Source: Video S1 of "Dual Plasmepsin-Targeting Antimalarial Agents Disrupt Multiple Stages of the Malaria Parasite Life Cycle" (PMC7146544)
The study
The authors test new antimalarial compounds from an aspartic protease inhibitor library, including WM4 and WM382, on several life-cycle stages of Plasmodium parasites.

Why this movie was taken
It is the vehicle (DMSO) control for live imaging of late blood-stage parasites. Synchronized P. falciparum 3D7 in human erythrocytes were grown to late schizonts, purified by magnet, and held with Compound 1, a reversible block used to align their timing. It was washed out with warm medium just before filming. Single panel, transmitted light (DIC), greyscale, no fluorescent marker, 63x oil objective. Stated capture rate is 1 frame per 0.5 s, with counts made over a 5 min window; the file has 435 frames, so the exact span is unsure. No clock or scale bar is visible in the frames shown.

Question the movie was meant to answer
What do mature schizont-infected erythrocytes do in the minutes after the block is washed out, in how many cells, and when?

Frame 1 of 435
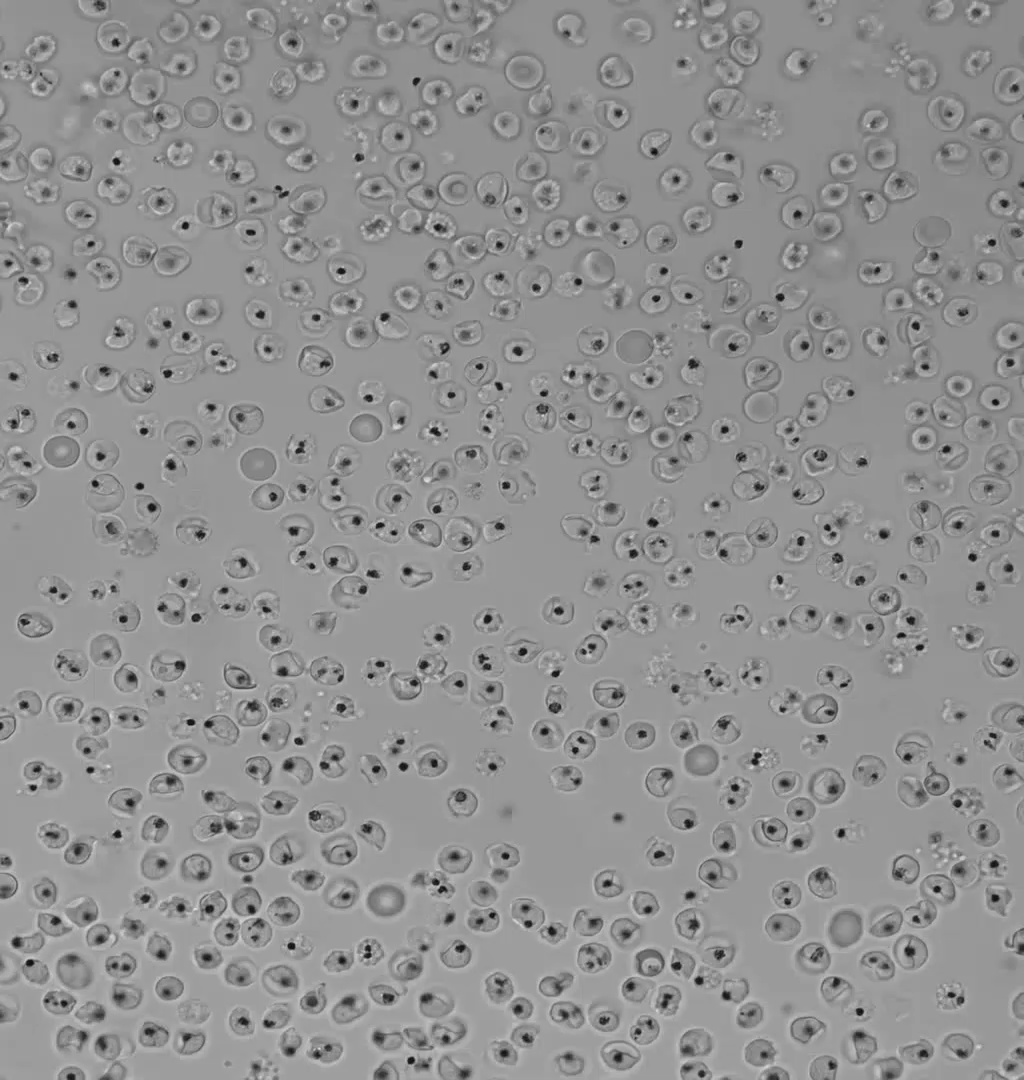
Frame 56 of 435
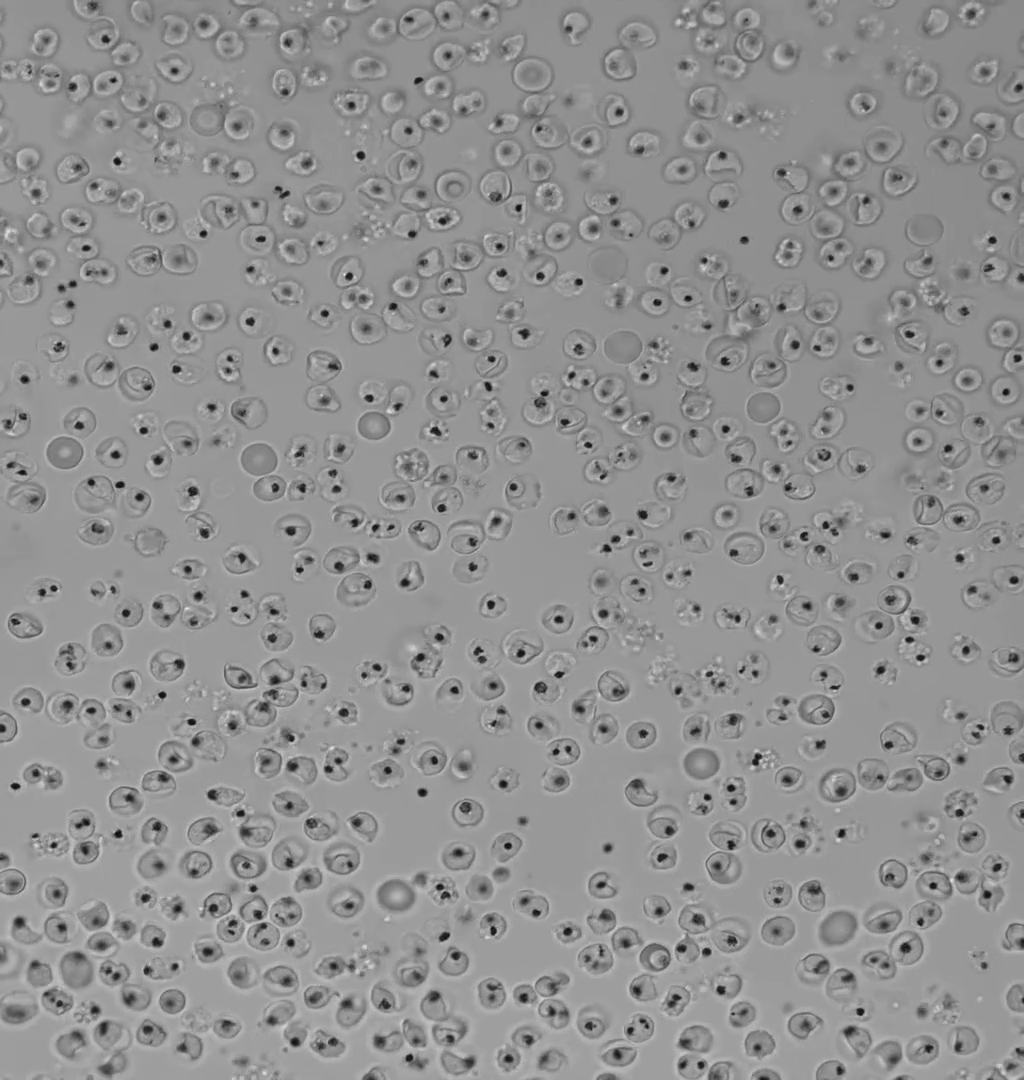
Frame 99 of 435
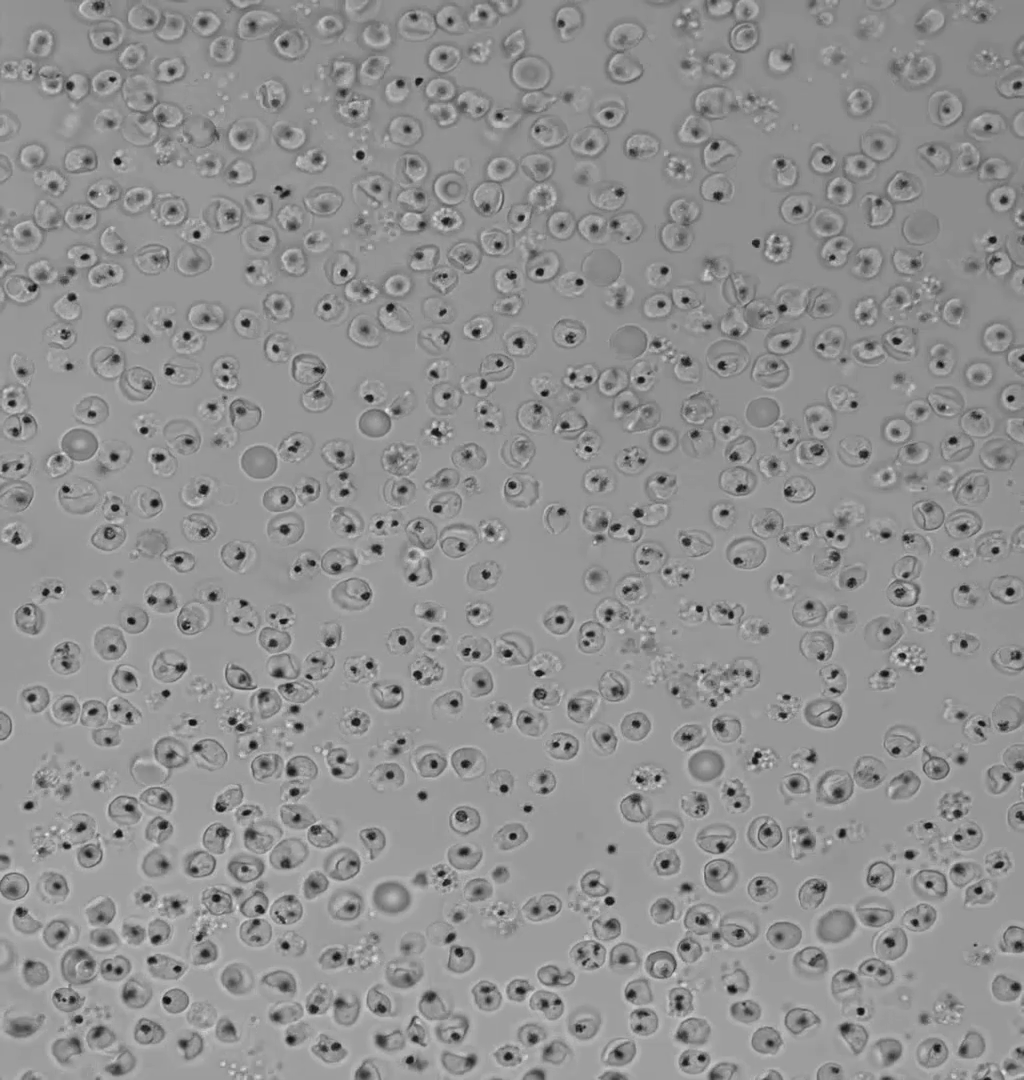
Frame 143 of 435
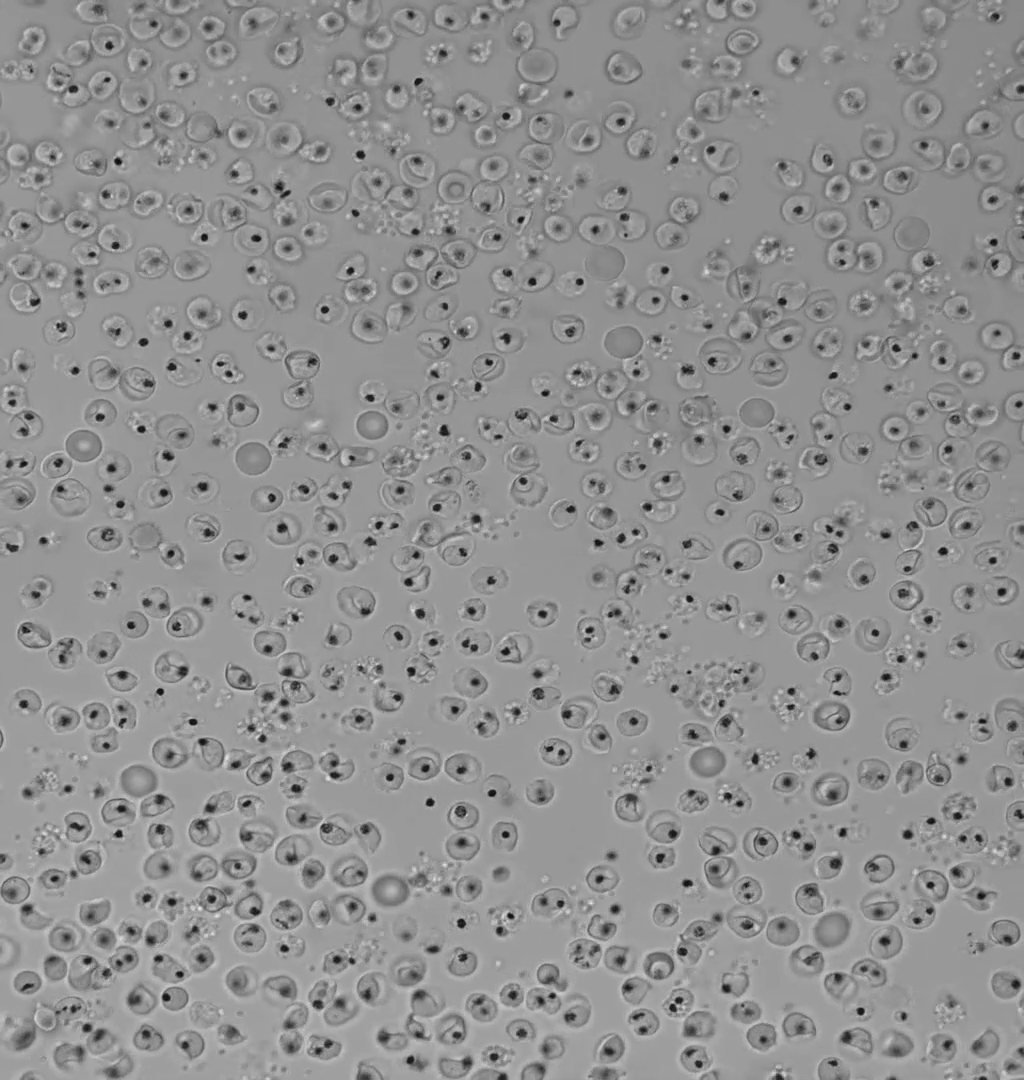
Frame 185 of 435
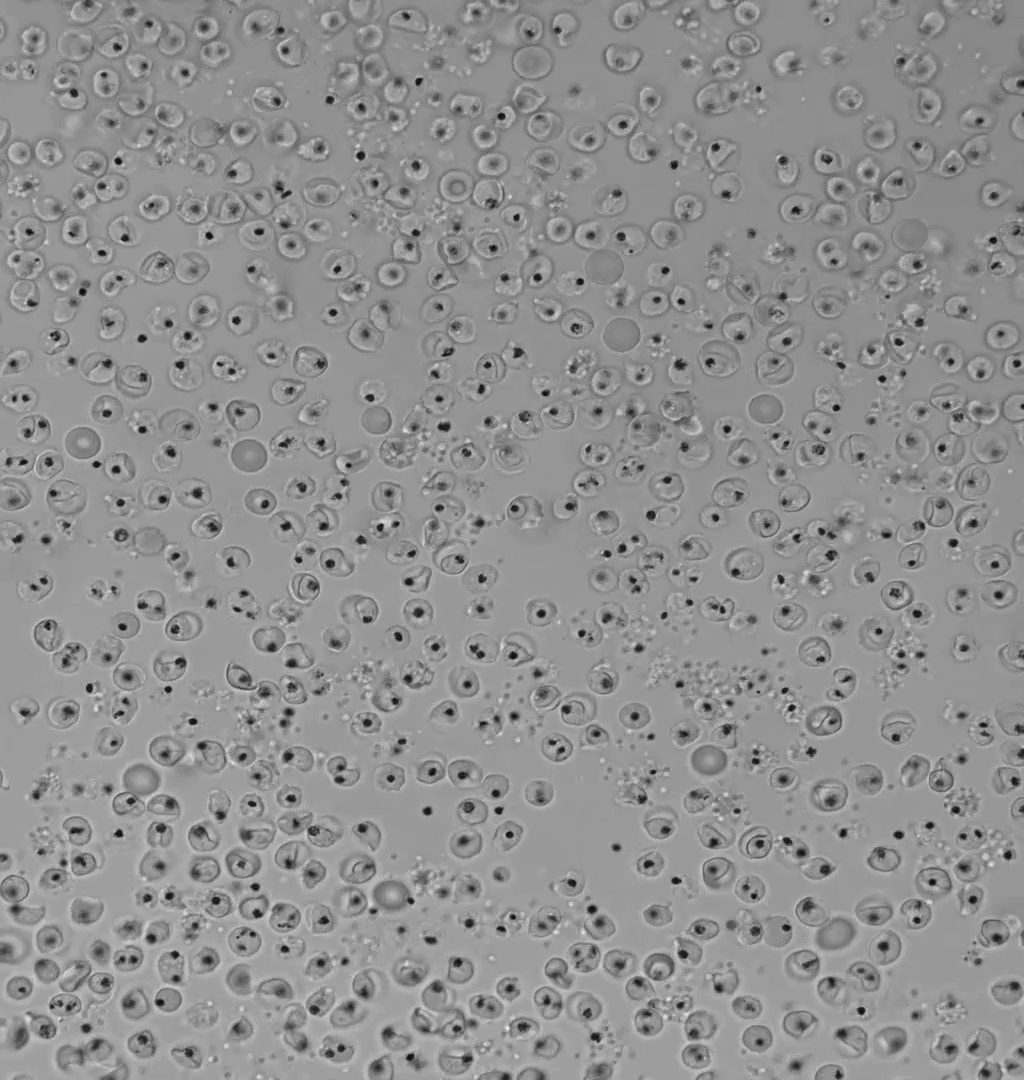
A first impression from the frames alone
The rosette stage varies more than tenfold in duration, although the final rupture is uniformly fast. Seen: the rosette beside the smooth erythrocyte is already a flower of merozoites at frame 1. It is still compact at frame 99 and open by frame 112, so it waited at least about 49 s at the stated rate. A similar rosette near the bottom is compact at frame 13 and open by frame 25. Later notes record rosettes lasting about 3 s and about 17 s, and one cell with no visible rosette. Every burst itself takes a second or two. Established: vacuole rupture precedes host-membrane rupture, with SERA6 cleavage of spectrin in between. Inference: the last step may have its own slow, variable, perhaps stochastic clock, separate from the PKG block. A rosette may instead be more than one state (PVM broken, host porated, or already open but sticky).

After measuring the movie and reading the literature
Malaria rosettes: usually brief wait, then burst
In 20 malaria-infected red cells seen both to turn into a cluster of daughter parasites and to burst, the wait was about 2.5 to 19 seconds, but one cell seen to cluster had still not fully opened after about 35 seconds, so whether the wait truly varies tenfold, and why, remains open.

In this film, taken as the no-drug control, malaria-infected red cells release their daughter parasites. The first reader saw the flower-like cluster before release last from 3 s to about 50 s, and proposed a slow, perhaps random, final clock.

Two checks limit any firm answer. No membrane marker exists here, so the state of the vacuole and host membrane is untested. And looking for clusters that formed but had not burst by the end turned up a case against a uniformly short wait: a doubly infected cell whose merozoites became visible at about frames 346-364 and half of which was still closed at 435, at least 71 frames later. A second had waited at least 30 frames.

The individual sightings are sound. The cluster beside the smooth erythrocyte holds from frame 1 to 101-102; the lower one scatters at 16-19. Most bursts take one to two seconds; at least two doubly infected cells were slower.

I traced 24 bursting cells back. In the 20 with a visible onset, the wait was 5-38 frames, median 16.5, about 8 s: a 7.6-fold range. Adding the two unburst cells, 20 of 22 burst within 38 frames, one exceeded that and one is undecided. Most longer waits belong to cells already lobed or clustered when first seen. The tenfold claim is therefore neither established among completed waits nor excluded.

The 50 s example mixes stages. At frame 1 it is lobed, with two pigment bodies and grey sheets; separate merozoites appear by about 48-57. Even so, its later stage, 23-38 s, exceeds all 20 completed waits. Other cells also stay lobed before a crisp stage, and some clusters never open. In the film taken as drug-treated, similar clusters persist and none of 40 candidates burst.

The waits look more regular than a single random step (P about 0.001), but allowing that I miss waits under four frames weakens this to 0.04, or 0.14 in late bursts. A random clock is not ruled out.

I favour mixed staging plus cells already under way at frame 1, with a possible slow group that may be doubly infected; that last link was noticed afterwards, and two double cells were fast. Published work already reports the same visible sequence, a slow flower stage with a 1-10.6 s poration lag, and variable vacuole-rupture-to-exit intervals. The source paper gives only percent egress and stills. What may be new is the half-second distribution in 20 cells, scored by eye by one observer.

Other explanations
(1) A genuinely slow subgroup, perhaps multiply infected cells, ~25%. For: A, #16, #42, L21 and #60 (34 frames) all show two pigment bodies. Against: doubles #11 and #45 took 14 and 11 frames; #3 and R5, with apparently one pigment mass, were also long; the link was noticed afterwards, not tested.
(2) One random final step (exponential clock), ~12%. For: not excluded once a 4-5 frame detection floor is allowed; L21 and left-censored cells lengthen the tail. Against: without a floor, 20 cells have CV 0.52 (P~0.001).
(3) Long-lived clusters already open but sticky, or dead, ~3% for the cells that burst suddenly. For: non-dispersing clusters in both films; L21 opened piecemeal. Against: A, B and #16 fly apart abruptly.
(4) Focus artefact: the refocus at ~199-210 spoils a few onsets (#25, #28; #57 is out of focus) but cannot create A's persistence before frame 102.

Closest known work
Nearest, opened: PMC13183284, PVM rupture to merozoite egress 445.9 +/- 25.3 s SEM, n=74, 30 s intervals; implied SD ~217 s, CV ~0.49 (my arithmetic). Same: variable interval between vacuole rupture and exit. Differs: fluorescent marker, minutes not seconds, so it may not be the same interval.
PMC11731718 (opened): PVM rupture to release 369 +/- 27 s SEM, n=35, implied CV ~0.43; natural egress kinetics called rather dispersed.
PMC5500368 (opened): DIC at 5 s intervals after PKG-inhibitor washout; loss of contrast and mobile merozoites = PVM rupture, shortly before host rupture; minimum delay after Compound 1 ~13 min.
PMC3564835 (opened): flower-type shape changes 6.8 +/- 0.6 min SEM, n=55; poration signal 0.98-10.63 s before egress, itself about tenfold.
PMC8167364 (opened): order of PVM rupture, poration and host rupture.
PMC5824807: abstract only.
Left as new: only the half-second DIC distribution of the last visible stage in 20 cells.

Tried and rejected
My own first conclusions that a random step was rejected and that all waits over 38 frames predate filming: withdrawn after the floor test and cell L21. Whole-frame difference score: dominated by drifting cells. Texture step detection: followed focus and pigment. First detector ran without output. A formal survival curve was not built: many frame-1 and frame-435 seeds were lobed, dead or non-dispersing.

